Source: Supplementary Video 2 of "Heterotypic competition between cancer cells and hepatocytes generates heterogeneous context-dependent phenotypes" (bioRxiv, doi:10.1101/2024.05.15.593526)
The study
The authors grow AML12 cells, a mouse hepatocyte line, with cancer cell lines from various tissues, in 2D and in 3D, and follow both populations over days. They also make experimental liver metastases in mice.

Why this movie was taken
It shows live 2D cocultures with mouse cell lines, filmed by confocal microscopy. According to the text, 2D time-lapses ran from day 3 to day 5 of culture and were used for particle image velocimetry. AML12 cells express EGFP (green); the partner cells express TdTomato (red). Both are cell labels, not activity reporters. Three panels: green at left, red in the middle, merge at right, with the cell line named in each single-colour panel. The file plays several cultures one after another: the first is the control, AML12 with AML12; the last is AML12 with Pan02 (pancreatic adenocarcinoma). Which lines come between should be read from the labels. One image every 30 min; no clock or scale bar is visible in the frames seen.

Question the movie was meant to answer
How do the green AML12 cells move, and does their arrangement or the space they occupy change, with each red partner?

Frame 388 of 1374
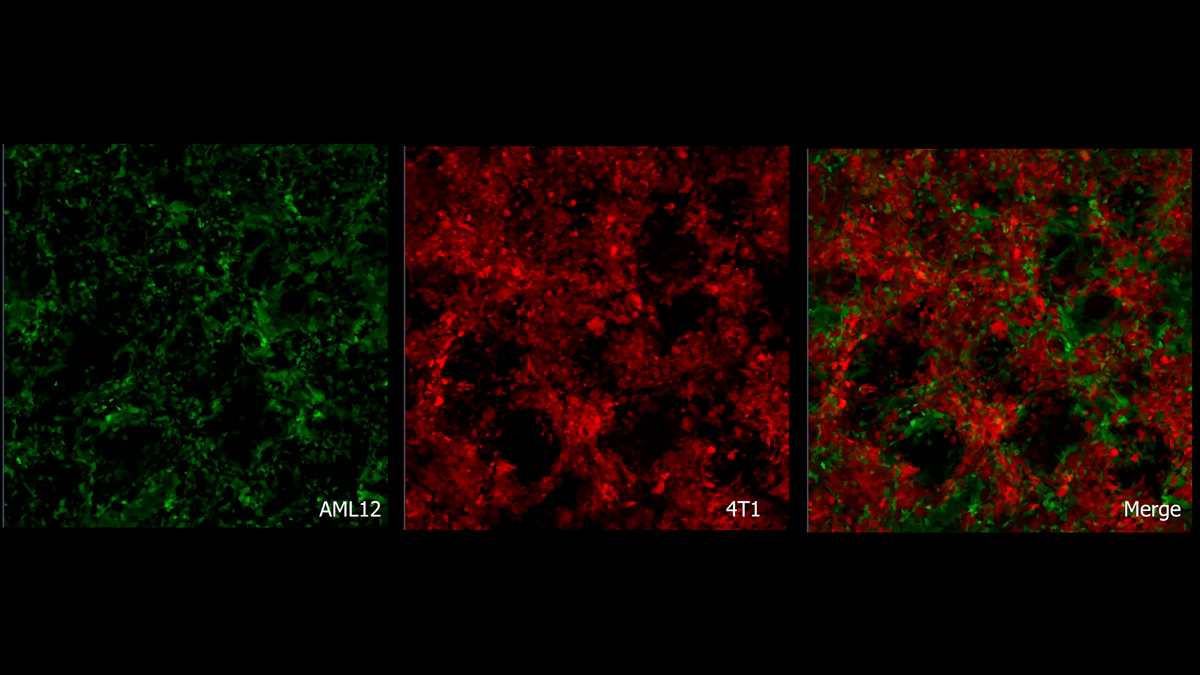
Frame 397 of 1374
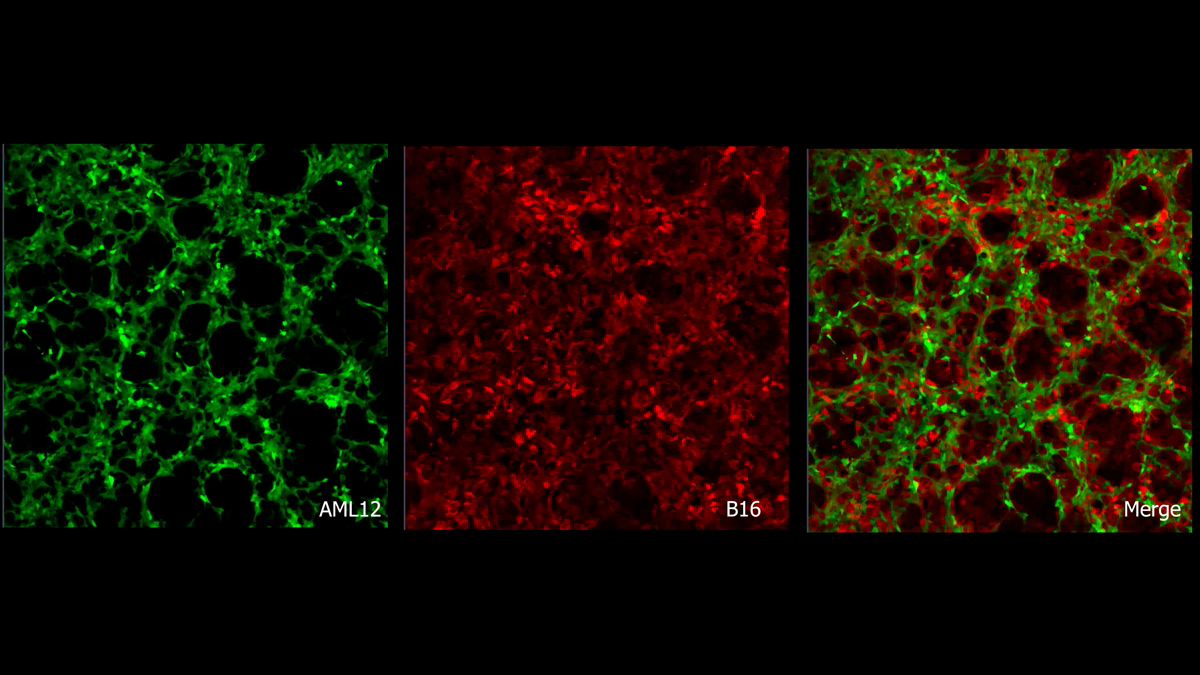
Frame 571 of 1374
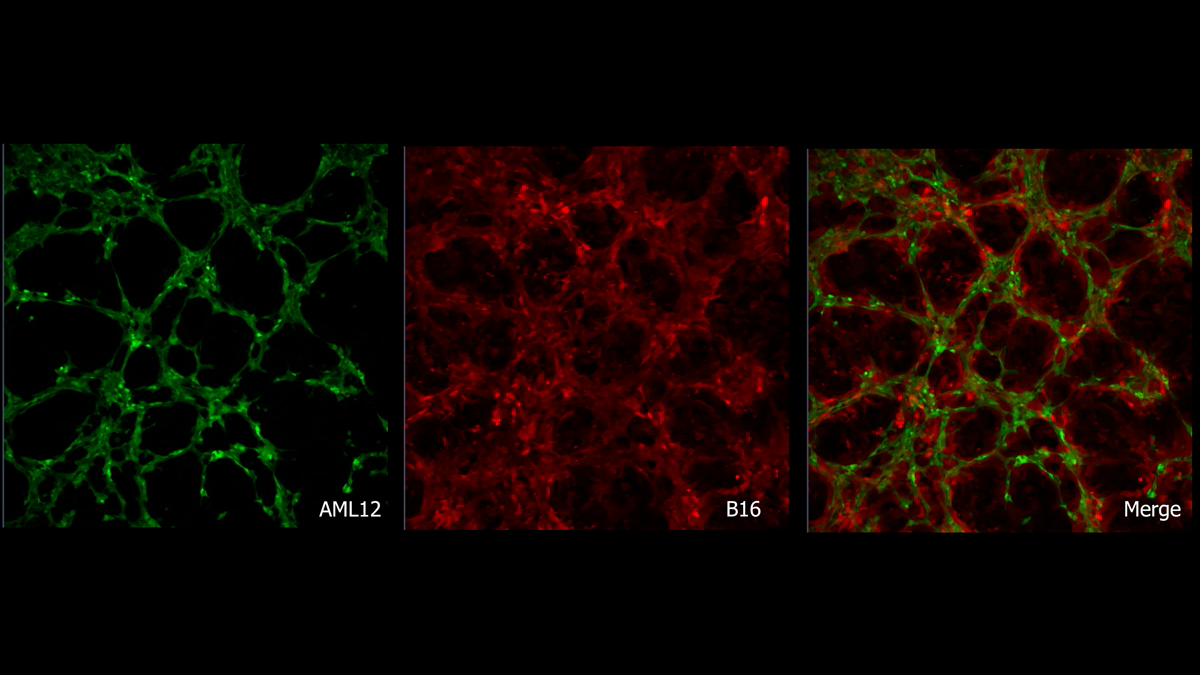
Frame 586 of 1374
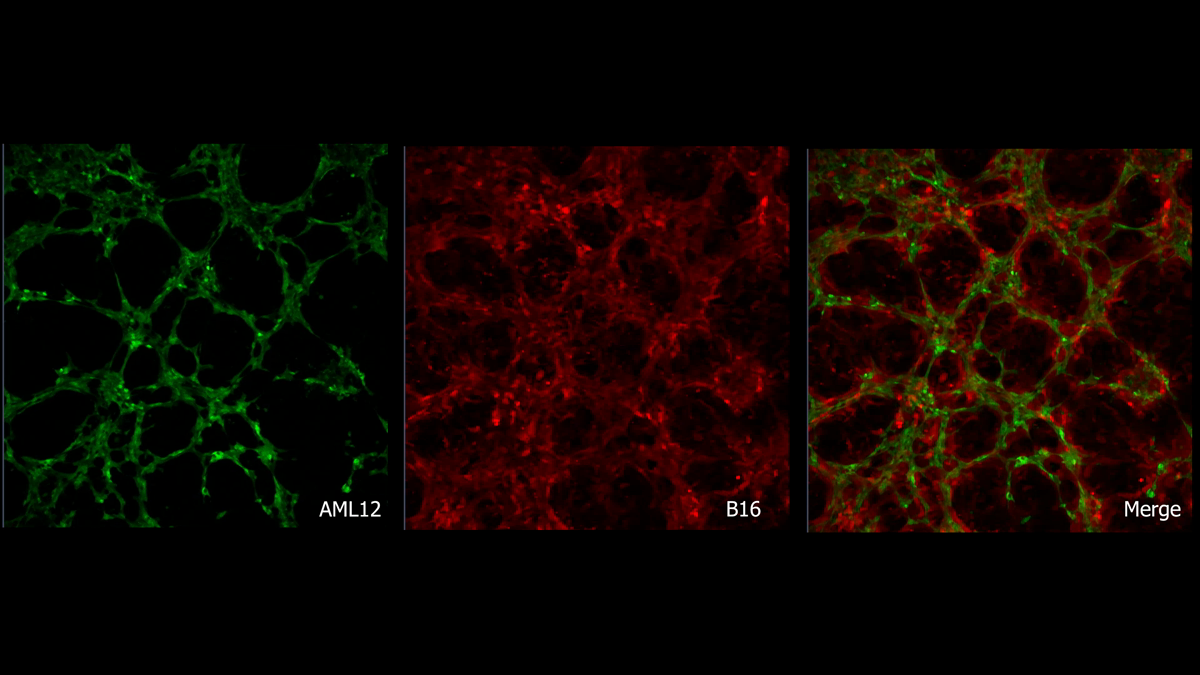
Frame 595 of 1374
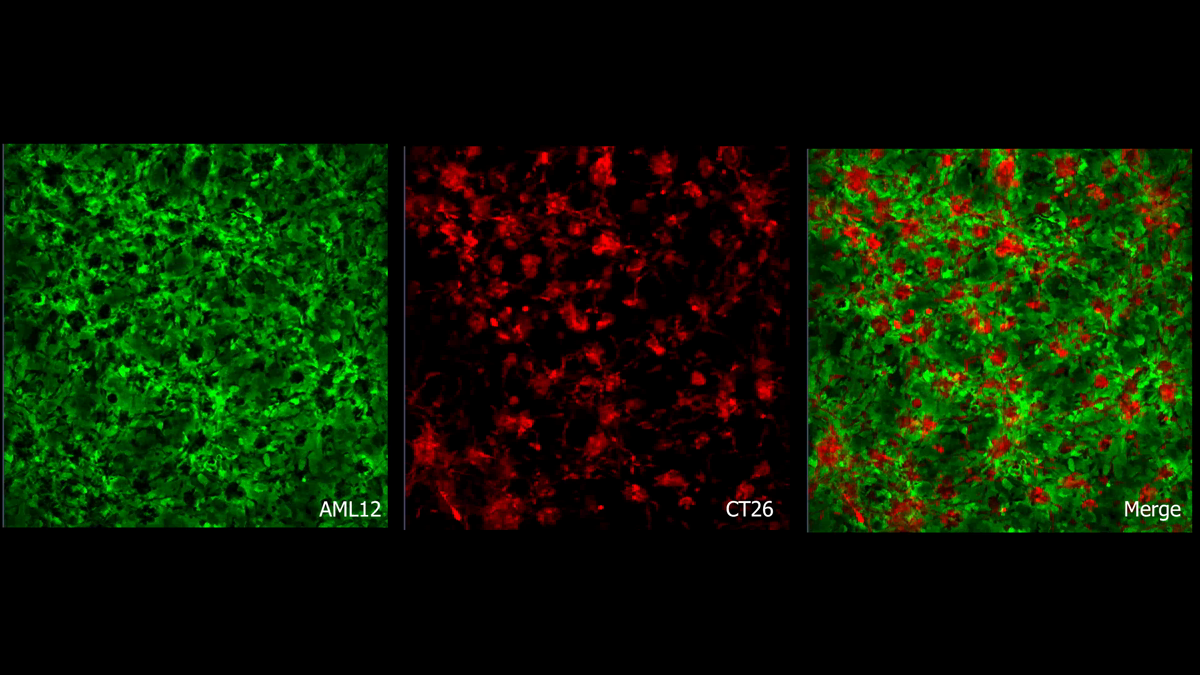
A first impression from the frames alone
The hepatocyte mesh forms first and the B16 pattern follows it. Seen: near the start AML12 cells already outline rounded spaces, while B16 label is nearly uniform with scattered bright cells. By frame 431 the hepatocyte cords and pocket rims are smooth, but B16 label is still spread through many pockets. A B16 mesh matching the AML12 cords becomes clear only later, by about frames 510–571, with elongated B16 cells along the cords and pockets depleted. Inference: the order suggests that the hepatocytes set the pattern and B16 cells are guided by cords, deposited matrix or tension lines, rather than melanoma clusters pushing hepatocytes aside. Thinning or loss of B16 cells in pockets, or bleaching that hides thin cells, could give the same order.

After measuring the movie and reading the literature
Melanoma and liver cells gather into one net
In one filmed culture, mouse melanoma cells and liver cells gather into the same net; the melanoma part sharpens hours later, yet it already borders the liver-cell strands in the first image and largely changes together with them, so who leads cannot be told.

What cannot be said comes first. This is one AML12–B16 field; no melanoma cell was tracked, there are no z-stacks for it, and force and matrix were not tested. Who leads is therefore open.

In this culture green hepatocytes retract into cords around rounded pockets between day 3 and day 5. The first reader saw the red B16 pattern appear later and inferred that hepatocytes set it.

The later sharpening is real. Red contrast trails green contrast in 9 of 9 tiles, by about nine kept steps or 7 h. Inside hepatocyte area red starts near average (1.02) and ends at 1.34, and pocket interiors lose share, from 30% to 18%. Fine-scale green and red are anticorrelated, which argues against crosstalk, and ratios cancel uniform bleaching.

But B16 is not uniform at the start: it is crowded at hepatocyte edges (1.28) and sparse far from them (0.55–0.59), outside the shifted-mask null of 0.91–1.11. Local changes in the two channels coincide best at zero lag, in a test that recovers an eight-step synthetic delay. Both labels flow toward cords in 9 of 9 zone-by-period averages; MC38 and AML12 showed no such flow, but had no comparable wide pockets and the other four partners were not tested.

Several results lean the other way. The change curve is skewed to green first, mainly in the first half, and 5 of 11 sampled red frames match an earlier green frame, 6 the same time, none a later one. Earlier green predicts later red better than the reverse, though a noisier red channel could do this. The first-frame distance profile predicts the layout of late red (r 0.77) but only about half its contrast. Shared velocity also occurs in controls.

Joint convergence is the best reading, at about one in two: both populations concentrate in the same ridges, with extra gathering or thickening in cords, or thinning in pockets. A side view in Fig. S7 shows raised AML12 with B16 beside and beneath. Guidance by the cords, pushing by B16 and thinning in pockets all remain possible.

None of the other 6 murine partners or 5 human cancer lines reaches B16's rise in overlap, although CT26 rises somewhat. The paper reports AML12 compaction, strongest with B16, and shows B16 along cords at day 5. B16F1 following a pre-formed endothelial net is published (PMC4110033). What remains new is modest: timing and shared movement of the red channel in one field. Sparse labelling with z-stacks would decide.

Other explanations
1. Hepatocyte cords, tension or matrix guide B16 afterwards (about 20%). For: 9 of 9 tiles with later red, 5 of 11 frames matching earlier green, early green-first lean, partial correlations. Against: rims at frame 397, zero-lag peak, 6 of 11 same-time matches. Matrix and tension untested.

2. B16 push or squeeze hepatocytes, the paper's view (about 12% as sole cause). For: strongest PIV convergence with B16; loss needs contact. Against, weakly: pocket centres are the dimmest red regions from the start and red flow there points outward, which pushing would also give. Not excluded.

3. Loss, flattening or fading of B16 in pockets (about 14%). For: raw red in pockets falls 48 to 21, in cords 62 to 56. Optical flow can also register the edge of a dimming zone. Against bare pockets: 0.1–0.3% empty red pixels, B16 area near full field in Fig. 1A. Thinning is not excluded.

4. Bleaching, crosstalk or display (about 4%): checks.

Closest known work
Nearest opened: the source preprint 10.1101/2024.05.15.593526 (same culture; AML12 compaction by PIV; day-5 still with B16 along cords). Left as new: timing and shared movement of the red channel in one field.
PMC4110033 (passages opened): B16F1 near a pre-formed HUVEC network elongate and migrate along it within about 80 µm in 3D gel. Same: B16 aligned with another cell type's net. Differs: endothelial net made first by design.
PMC11068562 (passages opened): intestinal cancer compacts wild-type liver cells and uses liver tissue as scaffold. Differs: tumour type, organoids/microtissues, no mesh timing.
PMC8678614 (passages opened): MDA-MB-231 aggregate under Matrigel by collective pulling. Differs: matrix overlay, one population aggregates.
PMC8137148 (search listing only): model of mechanical competition.

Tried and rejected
A window-matching PIV script returned no output; replaced by optical flow, which recovered a known shift. Human-movie correlations in a check used a crop running into black and were discarded; redone in a check. There HCT116 (0.29 to 0.33) and MDA-231 (0.35 to 0.42) have positive, slightly rising overlap, J82 0.01 to 0.07, Panc1 -0.02 to 0.07, HeLa -0.13 to -0.15; the AML12 control itself is positive (0.26 to 0.14), so absolute values there are not trusted. In the murine movie at sigma 10, CT26 also rises (0.31 to 0.44) and 4T1 from -0.09 to 0.06, but neither reaches B16 (0.47 to 0.76–0.78). Cross-lagged partial correlations are reported but not used as proof either way.

